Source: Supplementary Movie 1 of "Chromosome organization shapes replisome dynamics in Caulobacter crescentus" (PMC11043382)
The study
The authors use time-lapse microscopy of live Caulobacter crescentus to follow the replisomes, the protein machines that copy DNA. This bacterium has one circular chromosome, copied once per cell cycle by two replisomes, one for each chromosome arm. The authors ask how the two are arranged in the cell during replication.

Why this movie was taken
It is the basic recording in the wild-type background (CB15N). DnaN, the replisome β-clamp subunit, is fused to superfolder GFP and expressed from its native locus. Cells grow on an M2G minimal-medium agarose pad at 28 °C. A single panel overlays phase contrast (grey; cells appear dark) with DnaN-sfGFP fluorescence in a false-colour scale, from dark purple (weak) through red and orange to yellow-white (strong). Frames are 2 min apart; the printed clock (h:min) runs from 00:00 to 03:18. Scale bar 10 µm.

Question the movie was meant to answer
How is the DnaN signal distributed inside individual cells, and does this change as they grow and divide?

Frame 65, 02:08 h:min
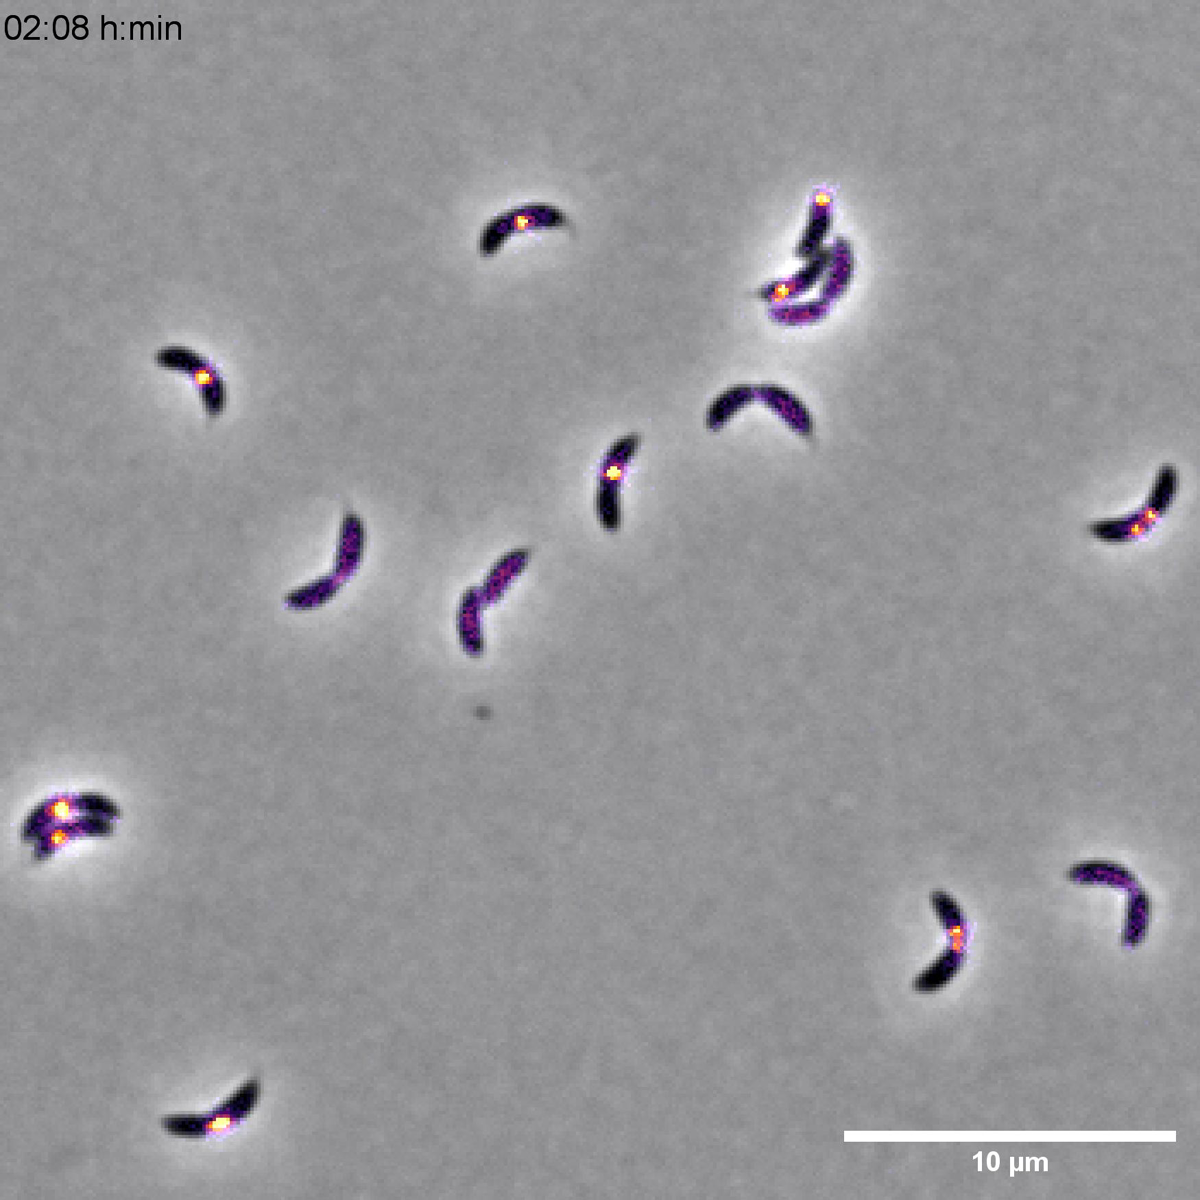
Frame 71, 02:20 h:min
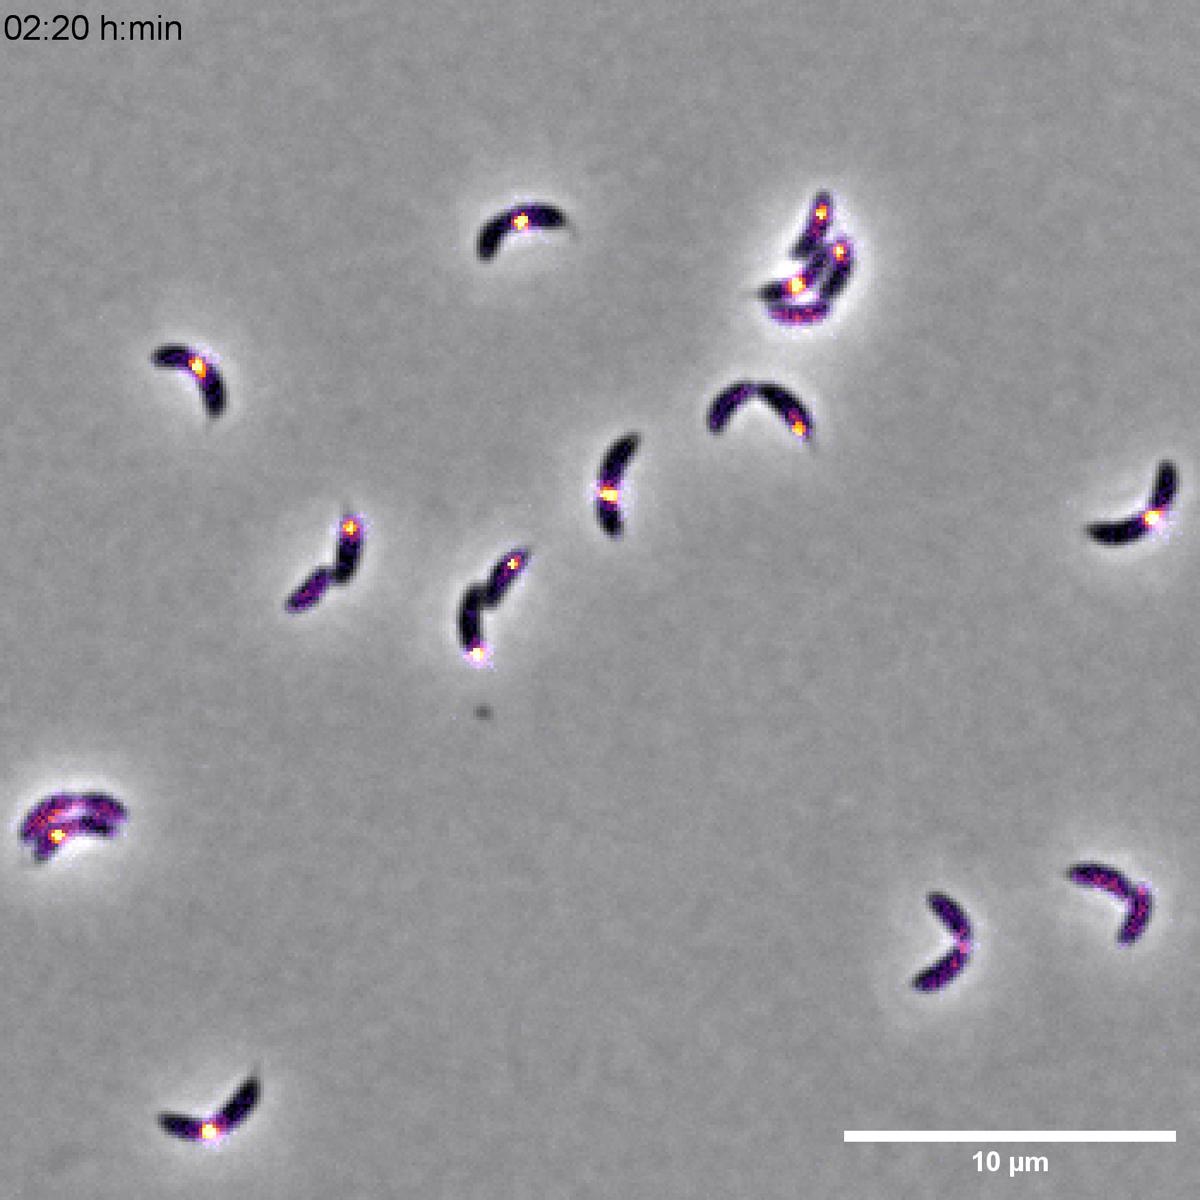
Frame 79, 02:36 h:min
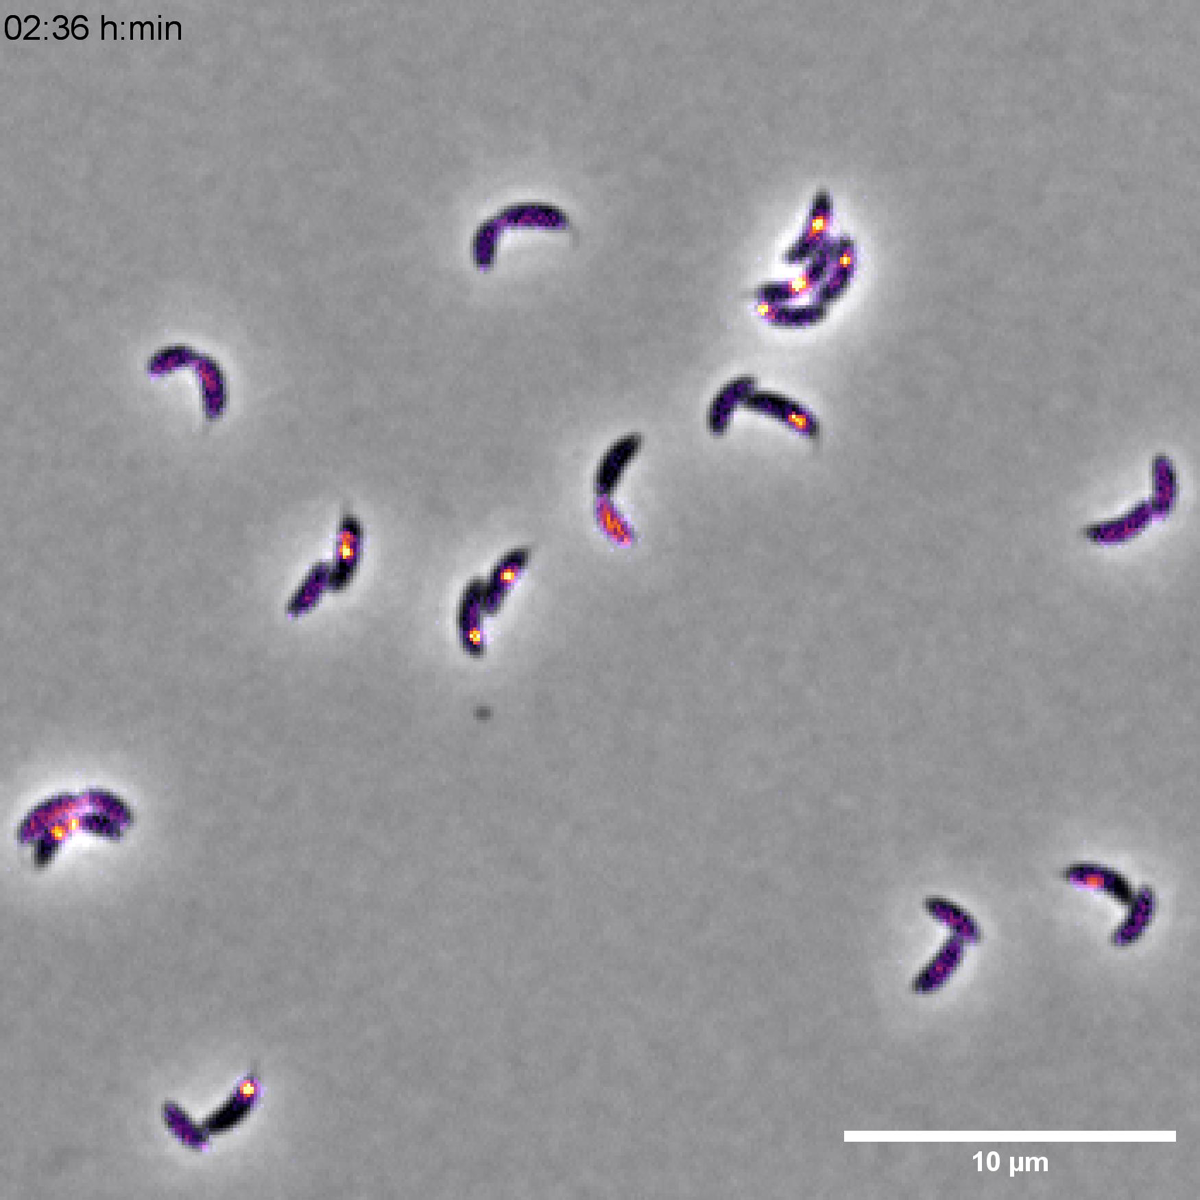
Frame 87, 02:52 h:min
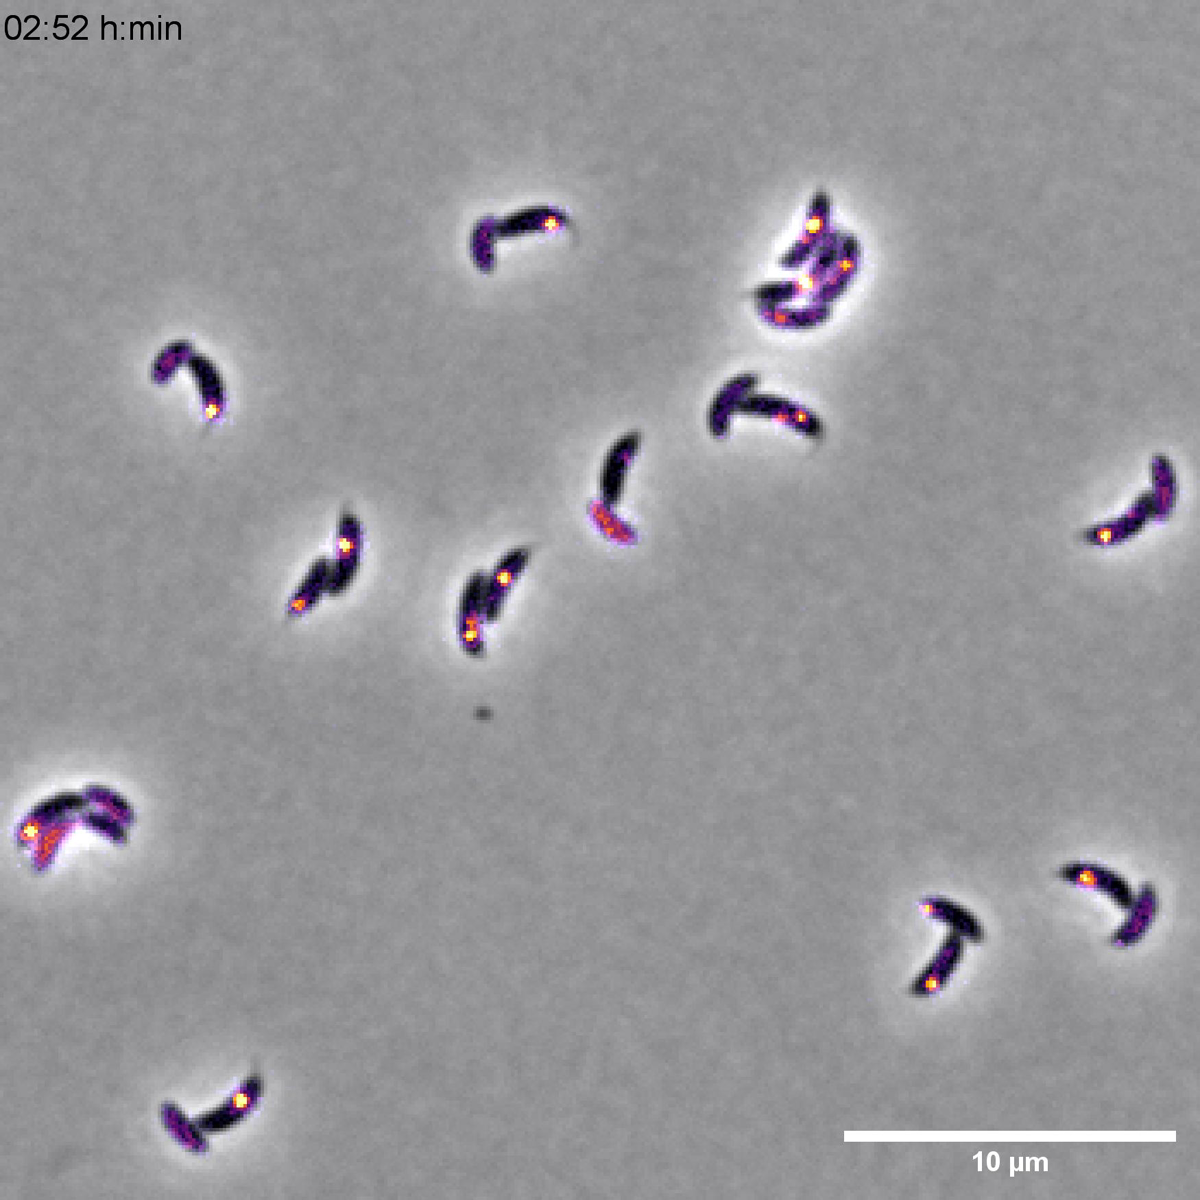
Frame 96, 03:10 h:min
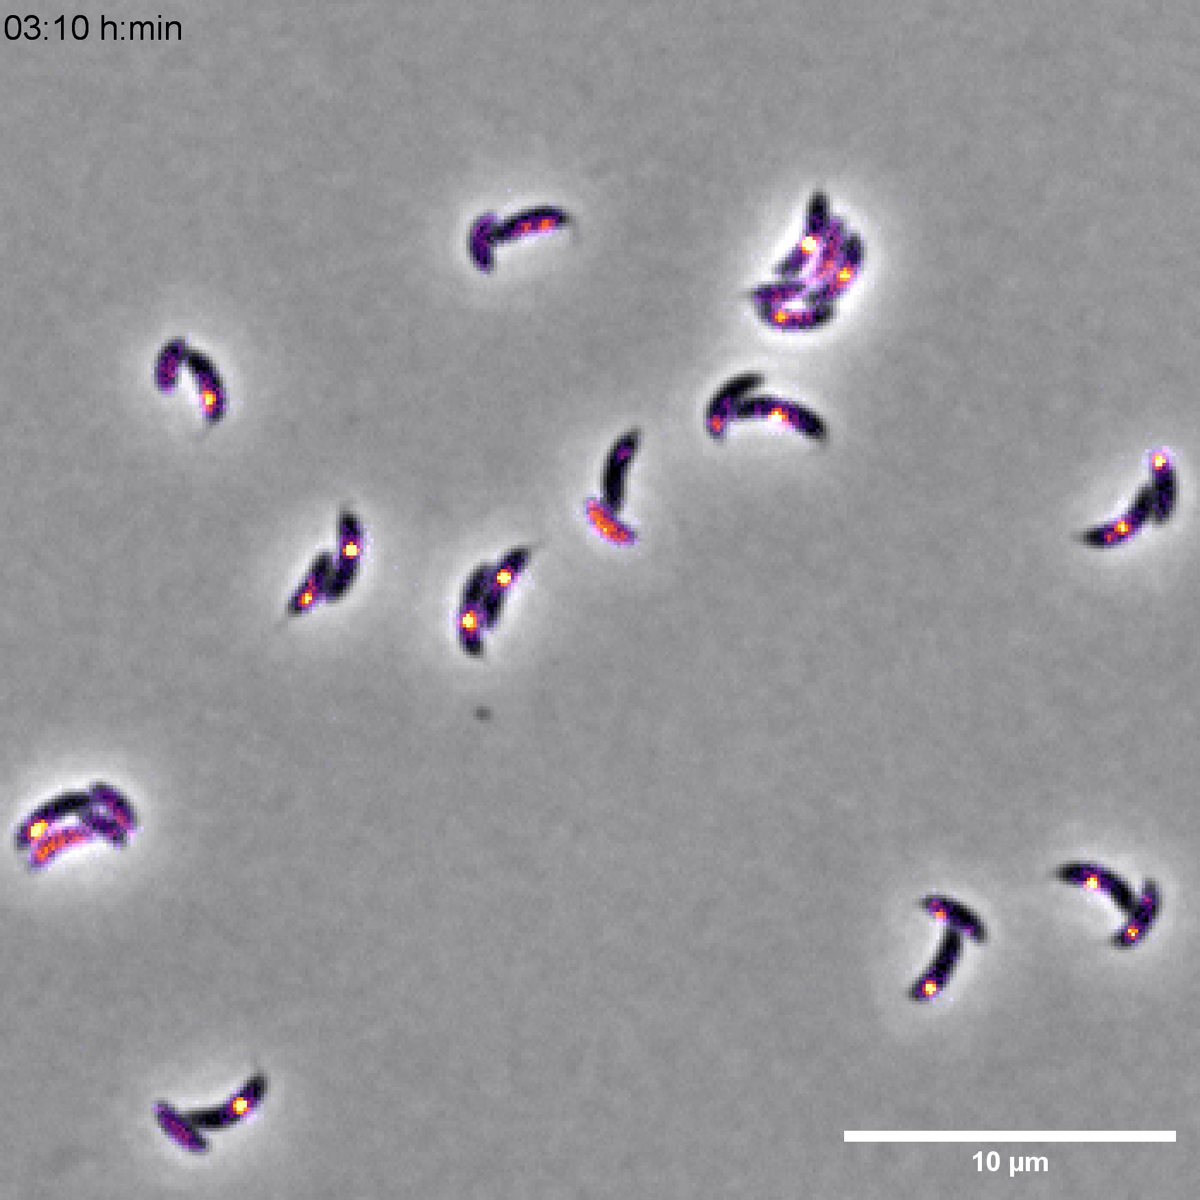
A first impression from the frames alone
The two latest-starting cells trap nearly all DnaN in one daughter. In the central cell the focus lies at the constriction at 02:20, is in the smaller half by 02:26, and at 02:36 DnaN fills only that half while the sibling stays dark. The lower far-left cell's DnaN likewise fills one half at 02:52. Other cells release DnaN into both halves. That the two affected cells are among the three last to start, with focus formation near 01:16-01:18, suggests that compartmentation can outrun replication or clamp unloading when initiation is late. The halves receiving the clamps differ: the stalk-tipped half in the far-left cell, but the half away from the tapered pole in the central cell, so the side may not be fixed. Whether DNA was still being copied after sealing, or was cleared through the septum by a translocase such as FtsK, is inference.

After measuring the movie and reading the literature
Some dividing cells leave one daughter nearly clamp-less
In 8 of 50 measured Caulobacter divisions (1 of 10 in wild type), the sliding clamp of the DNA-copying machinery was released into only one of the two future daughters, apparently because the halves were already sealed from each other, although sealing itself was not measured.

Two tests that would settle this were not possible: no movie carries a marker of cytoplasmic sealing, and the one SSB movie opened was not analysed. Sealing and ongoing copying are inferred.

What is seen is clear. When Caulobacter finishes copying its chromosome, the DnaN focus at the constriction falls apart and the clamp spreads. In nine of ten isolated wild-type cells both halves fill about equally (0.99-1.27). The central cell differs: its focus sits at the constriction at f70-72, slides into the shorter half, stays about 10 min, and dissolves between f78 and f79 into that half only, at 9.5:1. The receiving half then loses no detectable signal to f100; the sister rises from 13k to 27k, by synthesis or a slow leak. The lower far-left cell looks the same at f87, but neighbours spoil its ratio.

It recurs: 3 of 14 delta-rsaA, 3 of 8 delta-smc, 1 of 9 rsaA+ and 0 of 9 flip1-5 cells exceed 4:1 (montages 23, 25). In all, 8 of 50 divisions do this and 42 do not. The samples are too small to rank strains.

The best account is that the halves are sealed, or nearly so, before the clamp cluster dissolves. Against it, or at least not for it, neither constriction depth nor septum brightness in phase separates these cells. Slow clamp unloading after copying ended is compatible with everything seen, though the one-frame collapse looks like a normal termination. FtsK cannot be judged.

The late-initiation idea is mixed. Both wild-type cells are last starters, the imbalance correlates with start frame over all strains (rho 0.39, p = 0.014), and one-sided cells are longer at initiation (p = 0.014). But the two-group test gives p = 0.054, delta-rsaA cells starting at f28-32 are one-sided while five starting at f34-50 are not, and focus lifetimes are shorter, not longer (p = 0.008). Only five one-sided cells have a start frame, and birth times are unknown. The receiving side varies.

One consequence, seen by eye in three cells: the clamp-poor sister later forms a dim focus.

The passages of the paper that I read do not describe this. Fig. 6d(i) pictures one such rsaA+ cell without comment, and kymographs are cropped at focus disappearance. Figs 2, 3 and 7 and the supplementary images were not seen, and no calls remain. The search was limited. Early septum sealing in Caulobacter is, from memory, known, so this is filed as a new case of a known kind.

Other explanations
1. Slow clamp unloading after copying ended (about 40%; compatible with sealing). For: DnaN stays on DNA for minutes (the authors' 7.83 min half-life). Against: the whole focus drops in one frame (f78 to f79).
2. Septum still open but DnaN held on DNA in one half, or a narrow, slowly leaking neck (about 15%). For: no sealing marker; the sister's signal doubles by f100. Against: the signal is smooth, reaches the pole, and the rich half does not lose signal. In one delta-smc cell the rich half forms a polar focus at f58-60 while its sister stays dark.
3. Active pulling of the terminus, for example by FtsK (cannot tell). The focus moves off the septum over f72-78; a misplaced terminus or off-centre septum would look the same.
4. Focus, display or overlap artefact (<3% for the group). Other cells in the same frames are symmetric. Exact ratios are uncertain: the display clips dark values and saturates foci.
5. Sick or dead cell (<10%). The dark sister of the central cell regains DnaN and forms a dim focus near f93-94; the far-left rich half forms a focus by f98.

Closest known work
Nearest paper opened: the source, PMC11043382. Same: off-septum termination in some rsaA+ cells, with one one-sided release pictured but not described. Left as new: the WT cases, the recurrence in delta-rsaA and delta-smc, the ratios, and the fact that sisters then start with unequal clamp.
PMC7188993 (opened, keyword passages): ZapT ties the terminus to the Z-ring, which explains why foci normally end at the septum; no one-sided DnaN release in the passages read.
PMC11474046 (keyword search, no match): daughter growth differences in Caulobacter.
PMC5345879 (abstract only): in E. coli, FtsK can pump up to 80% of a chromosome between daughters; different organism, no clamp inheritance.
PMC5293282 (abstract only): DnaN tracking through the cell cycle in two bacteria, about replisome proximity.
From memory, not opened, leads only: Jensen 2006 (Caulobacter membrane invagination before replicated termini separate) and Judd 2003 (photobleaching showing compartmentation before separation).

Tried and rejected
- First crops were misplaced; redone in a check.
- Constriction depth (rho -0.08, p = 0.60), septum brightness (p = 0.30), length at termination (p = 0.24), frames to visible separation (p = 0.096) and duration as a rank correlation (rho -0.24, p = 0.16) did not separate one-sided cells. The phase images are coarse, but these results give no support to the sealing reading either.
- delta-smc k12 and k14 and rsaA+ k76 (2.2-3.0) are dim or intermediate and were not counted.
- delta-smc k3 was counted from the kymograph and ratio only, with no montage.
- The clusters (main k1 and k10) were left out: the axis is unreliable there.
- SSB movie: different colour scheme, not quantified.

